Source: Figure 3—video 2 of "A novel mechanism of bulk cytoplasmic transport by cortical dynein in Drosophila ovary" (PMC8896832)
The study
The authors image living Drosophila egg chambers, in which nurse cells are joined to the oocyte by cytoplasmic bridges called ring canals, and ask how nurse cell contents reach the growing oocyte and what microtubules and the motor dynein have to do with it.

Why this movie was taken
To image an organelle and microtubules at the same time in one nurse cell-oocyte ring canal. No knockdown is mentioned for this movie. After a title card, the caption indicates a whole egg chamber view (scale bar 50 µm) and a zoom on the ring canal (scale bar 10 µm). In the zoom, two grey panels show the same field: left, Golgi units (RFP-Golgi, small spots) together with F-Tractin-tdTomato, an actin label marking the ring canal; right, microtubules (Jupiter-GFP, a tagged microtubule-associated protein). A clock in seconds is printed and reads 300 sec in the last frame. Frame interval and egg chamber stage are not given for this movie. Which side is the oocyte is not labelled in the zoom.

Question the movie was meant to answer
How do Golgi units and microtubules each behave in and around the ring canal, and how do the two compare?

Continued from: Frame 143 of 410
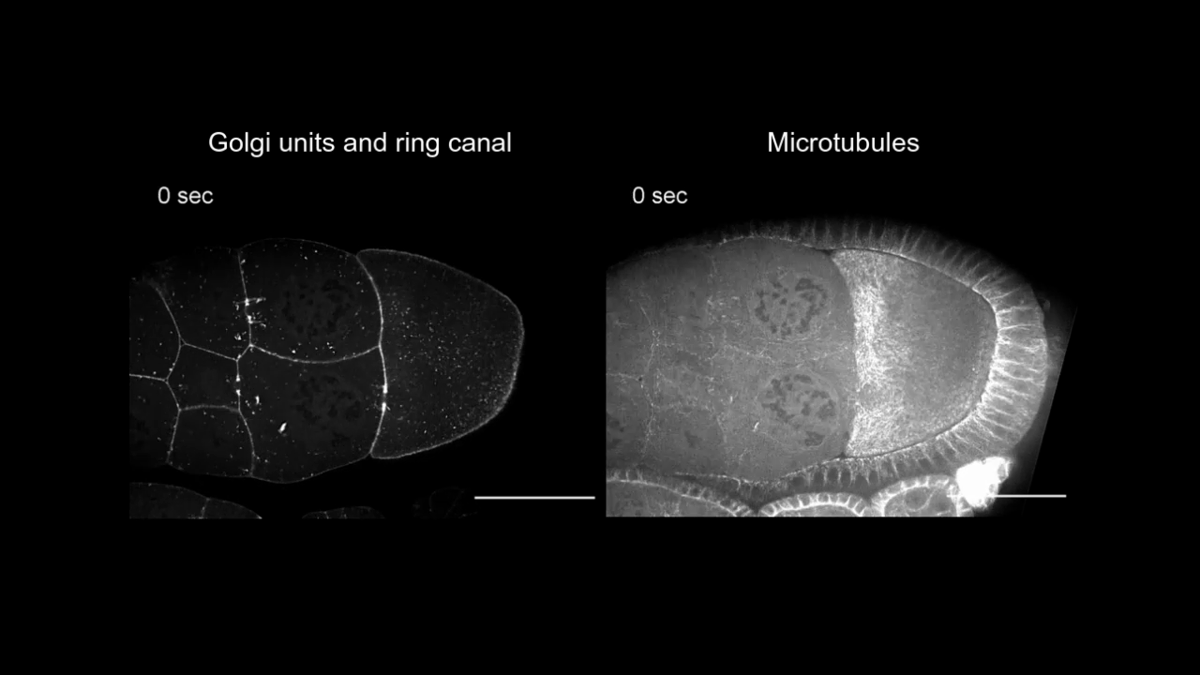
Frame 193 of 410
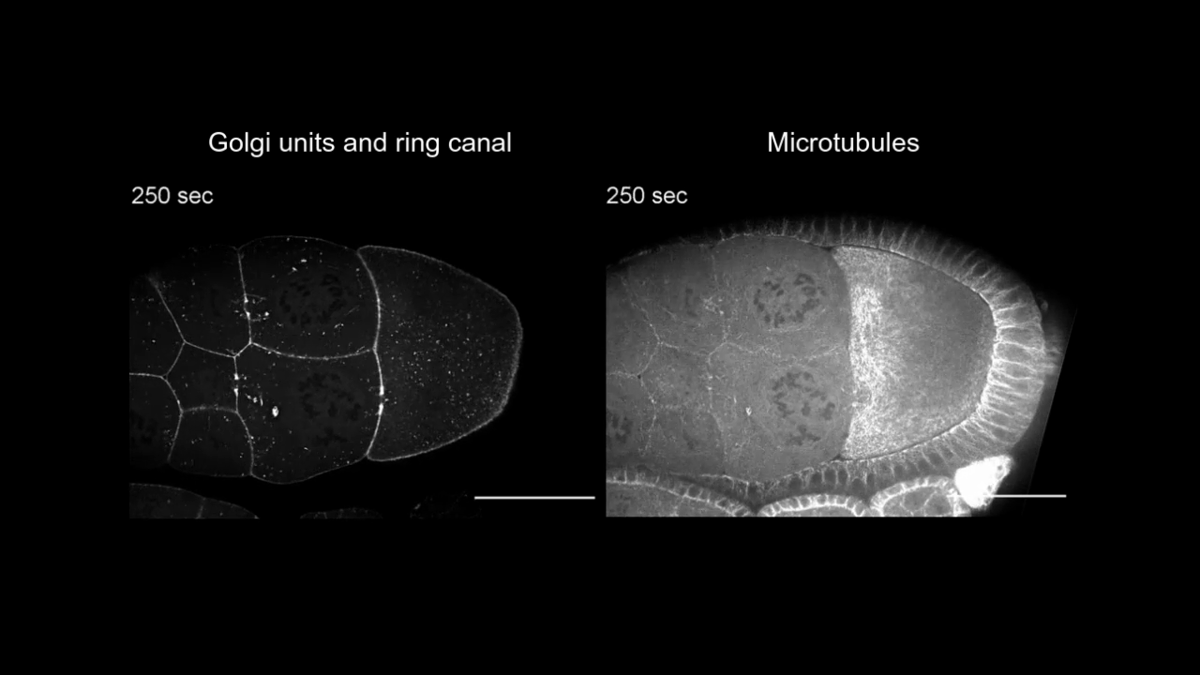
The nurse cells keep stirring without emptying. The clock and the familiar rearrangements confirm a replay, so this pass refines the reading without adding an independent test. A Golgi cluster sits beside paired F-Tractin thickenings with fanning strands on the upper nurse cell–nurse cell border, probably another ring canal, and Jupiter-GFP shows a wispy tuft there that changes shape while staying in place. Microtubules may gather Golgi units at that canal, although bright Golgi signal leaking between channels could contribute to the overlap.

The large body in the lower nurse cell drifts several micrometres over about 200 s, slightly away from the oocyte, and is nearly still by 250 s. That averages only hundredths of a micrometre per second, far below typical dynein stepping speeds, so slow local cytoplasmic movement or a hindered aggregate fits better than sustained motor runs.

Nurse cell cortical microtubule lines sharpen late, but nuclear profiles change too, so a focus shift is likely. The microtubule-poor notch beside the probable oocyte canal becomes shallower up to about 180 s and then holds; passage through it remains unresolved.

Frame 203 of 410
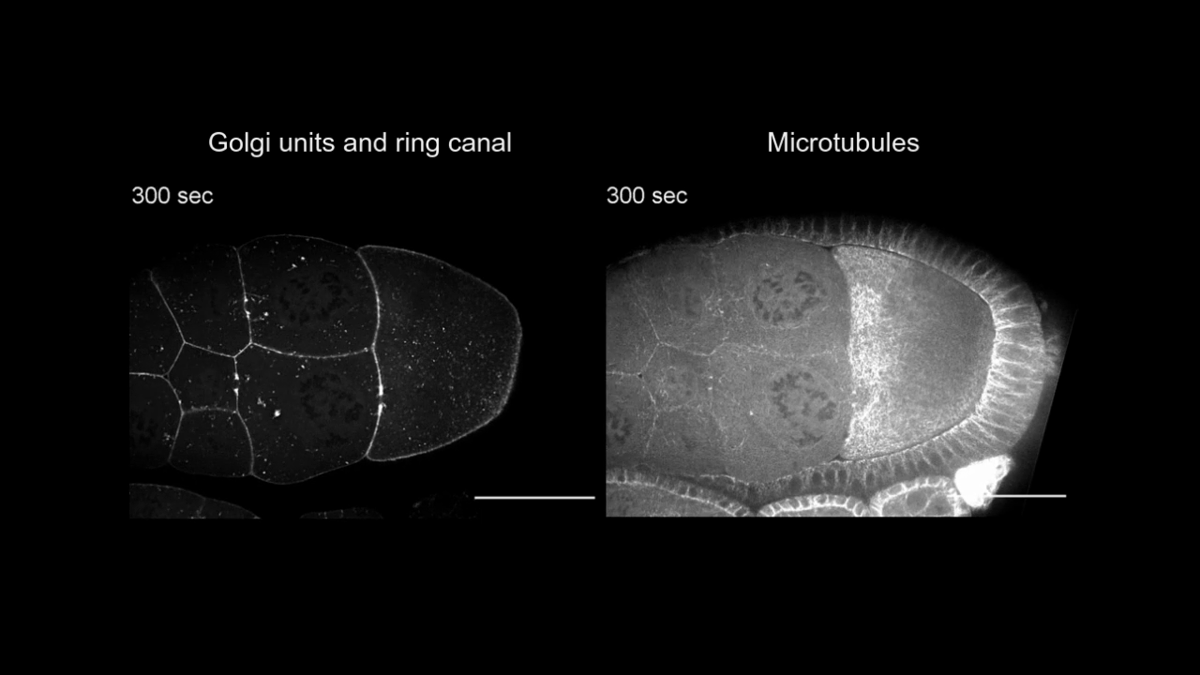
The nurse cells finish this replayed stretch, 250 to 300 s, still stirring locally without shrinking, so transfer to the oocyte remains too gradual to change cell size. In the lower nurse cell, the short Golgi profiles between the large body and the anterior border are sparser by 300 s, while the body itself barely moves. Neighbouring cargo therefore differs in mobility, as expected if small Golgi units engage motors or microtubules while a bulky aggregate is hindered. Some Golgi units may simply have left the focal plane, and none can be followed to a canal.

Beside the probable oocyte canal, brighter Jupiter-GFP strands border the microtubule-poor notch and persist while their fine shape changes. Oocyte microtubules may thus be arranged around incoming cytoplasm, or filaments may be arriving there themselves. This view cannot separate these; the zoomed canal is needed to compare Golgi and filament motion.

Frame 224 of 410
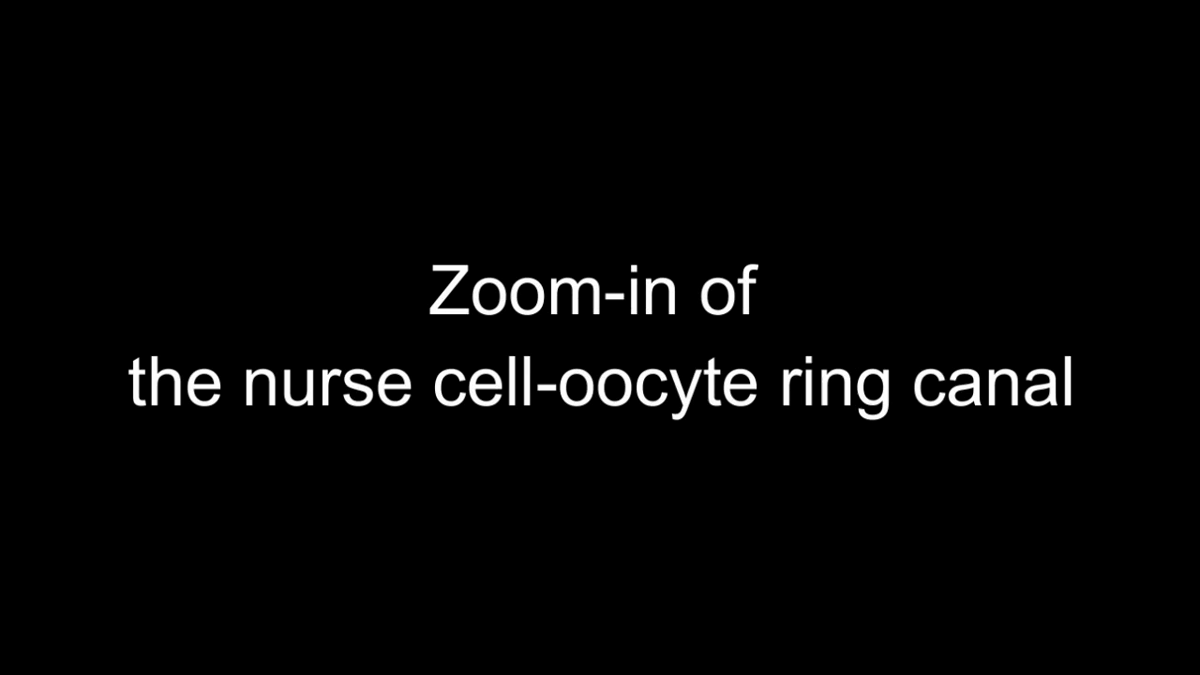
The egg chamber shows no new activity here: the cyst is held at its 300 s state, and a title card then announces the zoom on the nurse cell–oocyte ring canal. The stillness comes from the edit and does not mean transport has paused.

The held view does raise one caution for the zoom. At the probable canal, small bright spots also appear in the Jupiter-GFP panel, close to the paired F-Tractin marks and the microtubule-poor notch. They could be microtubules gathered at the rim, or signal shared between channels, as suspected for the large body in the lower nurse cell. A fixed bright rim in the microtubule panel should therefore not be taken as stationary filaments.

The informative evidence will be filaments inside the opening, and whether they shift with neighbouring Golgi units or stay put while Golgi units pass.

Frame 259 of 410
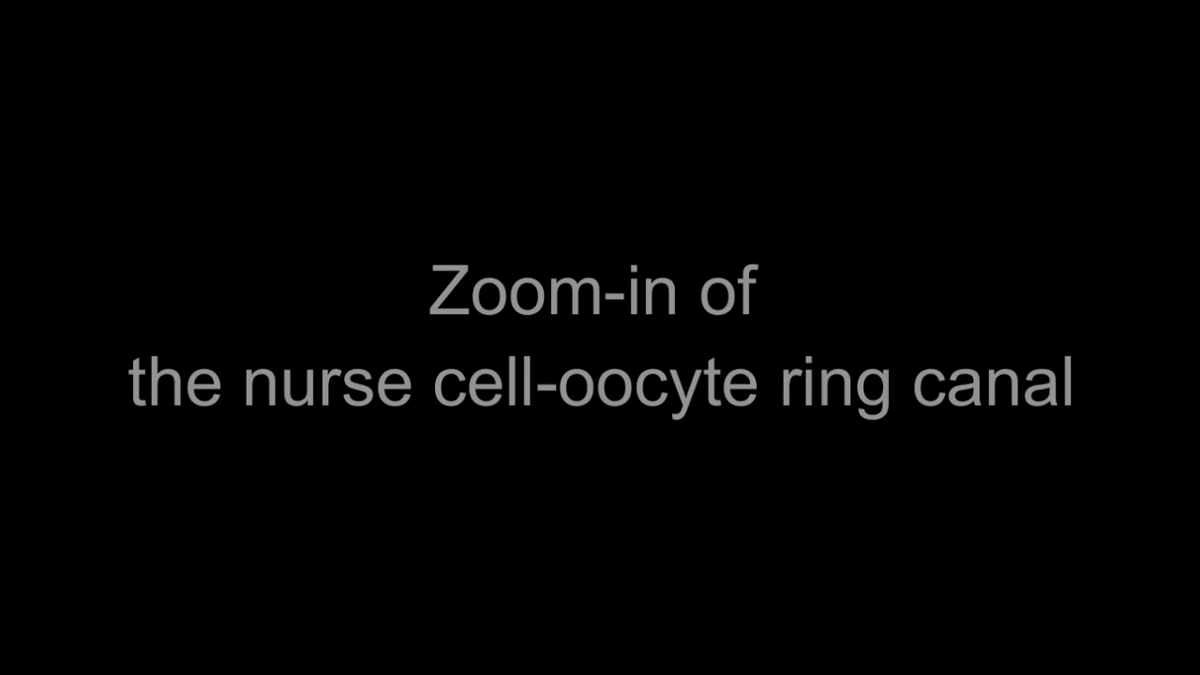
The egg chamber is out of view behind the fading title card for the zoom, so this interval adds no evidence about Golgi units, microtubules or flow through the ring canal.

One feature of canal anatomy will help when the zoom opens. In other work, nurse cell–oocyte canals at mid-oogenesis are several micrometres to about ten micrometres wide, much larger than a single Golgi unit, so the rim itself should not force Golgi units and filaments to move together. If they do share direction and speed across the opening, that would point to a common carrier, either moving cytoplasm or sliding microtubules that drag their surroundings. If Golgi units instead pass neighbouring filaments that hold still, individual motor runs along fixed tracks would be the better explanation.

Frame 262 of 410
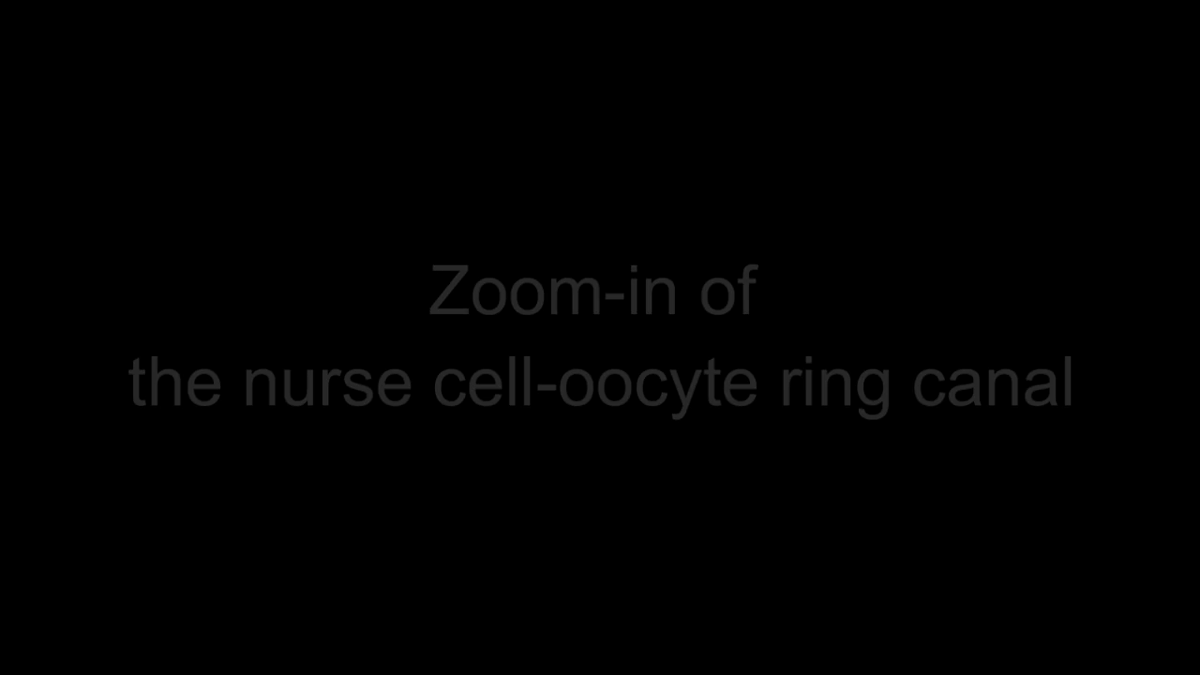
The ring canal is still out of view while the zoom's title card fades almost to black, so this interval says nothing new about whether Golgi units or microtubules cross from nurse cell to oocyte. The dimming is an edit, not a change in the egg chamber.

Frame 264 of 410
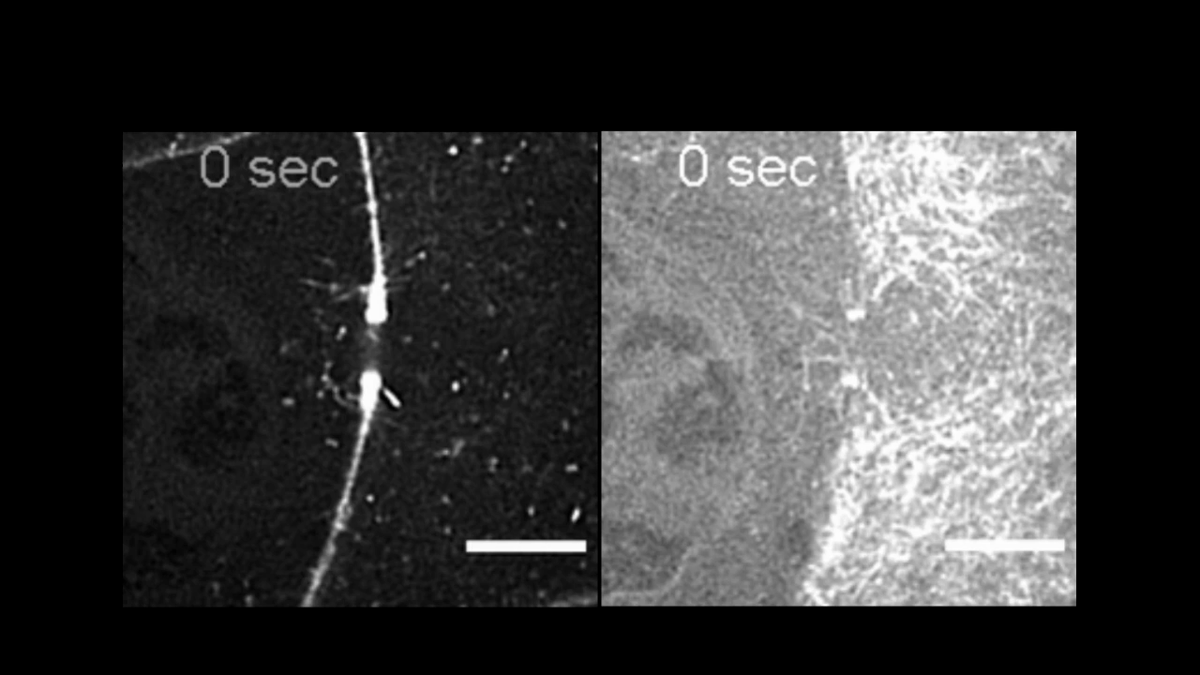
The zoom confirms an open bridge between nurse cell and oocyte: the F-Tractin border thickens into two rim sections around a gap of about 4 µm, so the paired marks called probable earlier are indeed a ring canal. The oocyte is the side with the dense Jupiter-GFP mesh, while the nurse cell opposite shows its large nucleus. Fine actin strands fan from the rim, mostly into the nurse cell, and may anchor or reinforce the canal.

Golgi units lie near the nurse cell mouth and are more numerous in the oocyte, consistent with delivery but not proof of it. On the nurse cell side, several thin microtubules reach toward the opening, so filaments are available there as tracks or as cargo. Just inside the oocyte, the microtubule-poor zone aligns with the opening and reaches about 8 µm deep, which strengthens its link to the canal and perhaps to incoming cytoplasm. At 0 sec, neither direction nor speed can be judged.

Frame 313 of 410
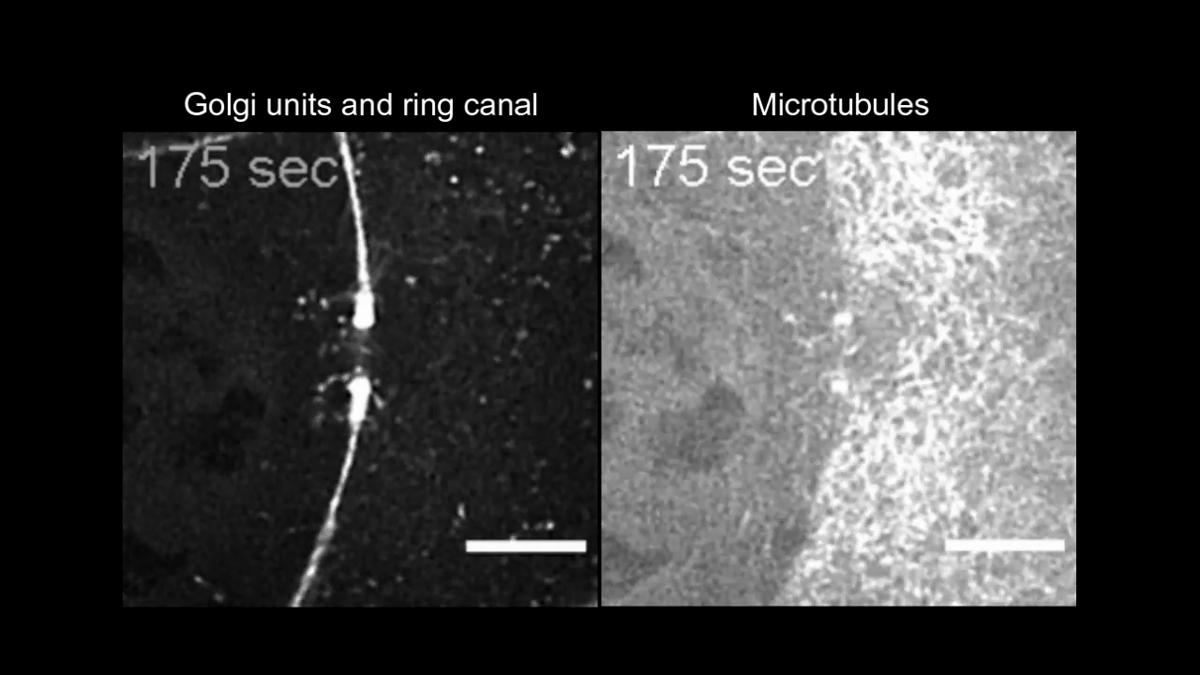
The nurse cell is moving cargo and filaments through the ring canal, while the F-Tractin rim keeps its opening of about 4 µm. A bright group of Golgi units reaches the nurse cell mouth at 10 s; one bright unit then lingers 4–6 µm outside the rim until about 70 s, while others pass. A unit beside the lower rim is level with the rim at 65 s and nearly 2 µm inside the oocyte by 85 s, about 0.1 µm/s. Other units collect along the rim's actin strands, notably at 155–190 s, perhaps hindered or waiting there.

Microtubules are not fixed rails. A short oblique filament about 2 µm long lies in the opening from about 75 s, and by 175 s it has drifted more than 1 µm toward the oocyte, at about 0.02 µm/s. Both its ends shift, which growth from one end would not do, so it is being carried. Its creep is slower than the fastest Golgi unit, so passage is uneven within one opening. Longer filaments at the mouth come and go, by sliding, growth or focus change.

The oocyte's microtubule-poor zone shrinks from about 8 to 5 µm deep by 150–175 s as mesh appears across its far part.

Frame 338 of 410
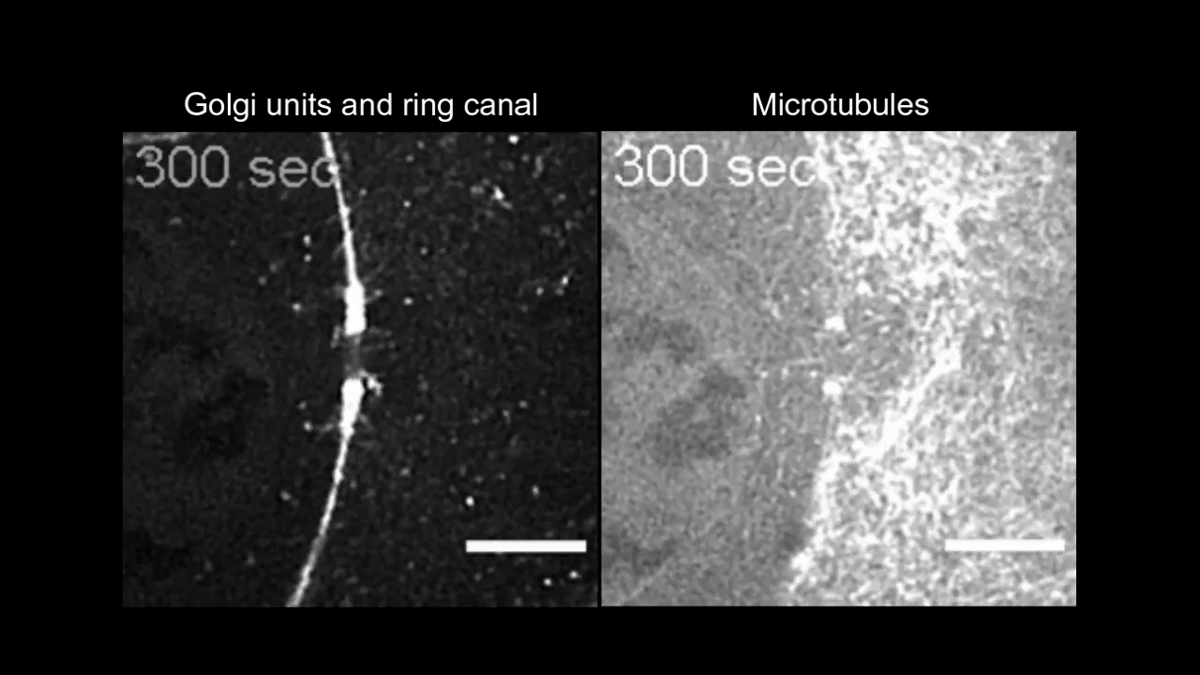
The nurse cell passes Golgi units and microtubules toward the oocyte in the same interval. A Golgi cluster sits about 1 µm on the nurse cell side of the rim at 195 s, stretches through the opening by 215 s and lies almost 2 µm inside the oocyte by 235 s, just under 0.1 µm/s. It then creeps only about half a micrometre by 265 s, with a thin thread linking it to the lower rim, perhaps snagged on actin.

Meanwhile a microtubule curves round the upper rim. Its leading end advances from the rim to about 3 µm inside the oocyte between 185 and 215 s, about 0.1 µm/s and close to the cluster's pace. Its nurse cell end stays 5–6 µm outside the rim until 250 s, so sliding of the whole filament is not shown; growth, unbending or arrival in focus could extend the front. By 230–235 s a wavy piece lies separate on the oocyte side. A short filament already in the opening continues inward to about 190 s.

Inside the oocyte, mesh strands facing the canal move several micrometres away from it and gather into thick strands by 260–300 s, reopening the microtubule-poor zone. Shared direction and similar speed favour flow or microtubule sliding, but cannot identify dynein as the driver.

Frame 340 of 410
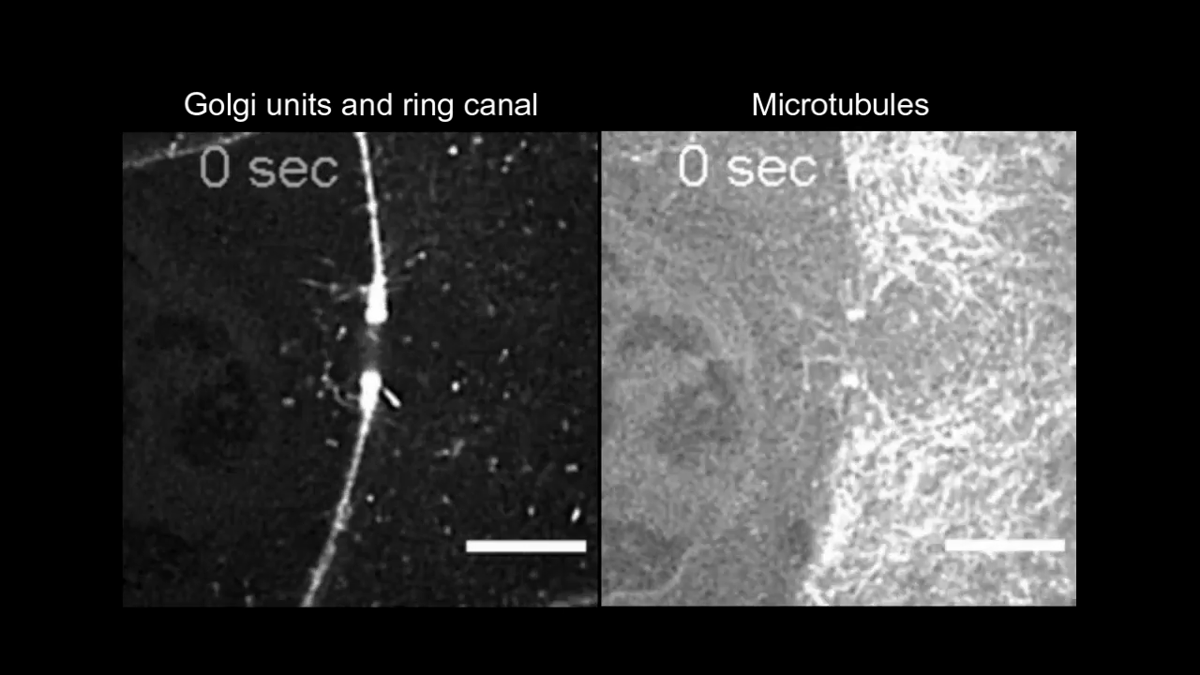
The ring canal has not reset: the clock returns to 0 sec, so the zoom is replaying, and these frames compare the end of 300 s with its start. The opening stays about 4 µm wide, so cargo exchange does not depend on the canal visibly widening. The rim and adjoining border sit about 1.5 µm nearer the nurse cell at 300 s. In the whole-chamber view the oocyte's posterior tip hardly shifted, so simple sample drift does not explain this; slight oocyte expansion or a change of focal plane does better.

A compact rod lies beside the lower rim on its oocyte side at 0 sec, whereas an irregular cluster occupies nearly that place at 300 s. The intervening crossing suggests different Golgi units, making the spot a possible stopping place. RFP-Golgi and F-Tractin-tdTomato share this panel, however, so some of this signal, especially the straight rod, could be actin.

Short filaments at the nurse cell mouth at 0 sec give way to a thin, nearly straight one by 300 s. The oocyte's microtubule-poor zone is about 8 µm deep and open initially, then closer to 7 µm and bounded by thick strands, consistent with a network reshaped by inflow or by its own motors.

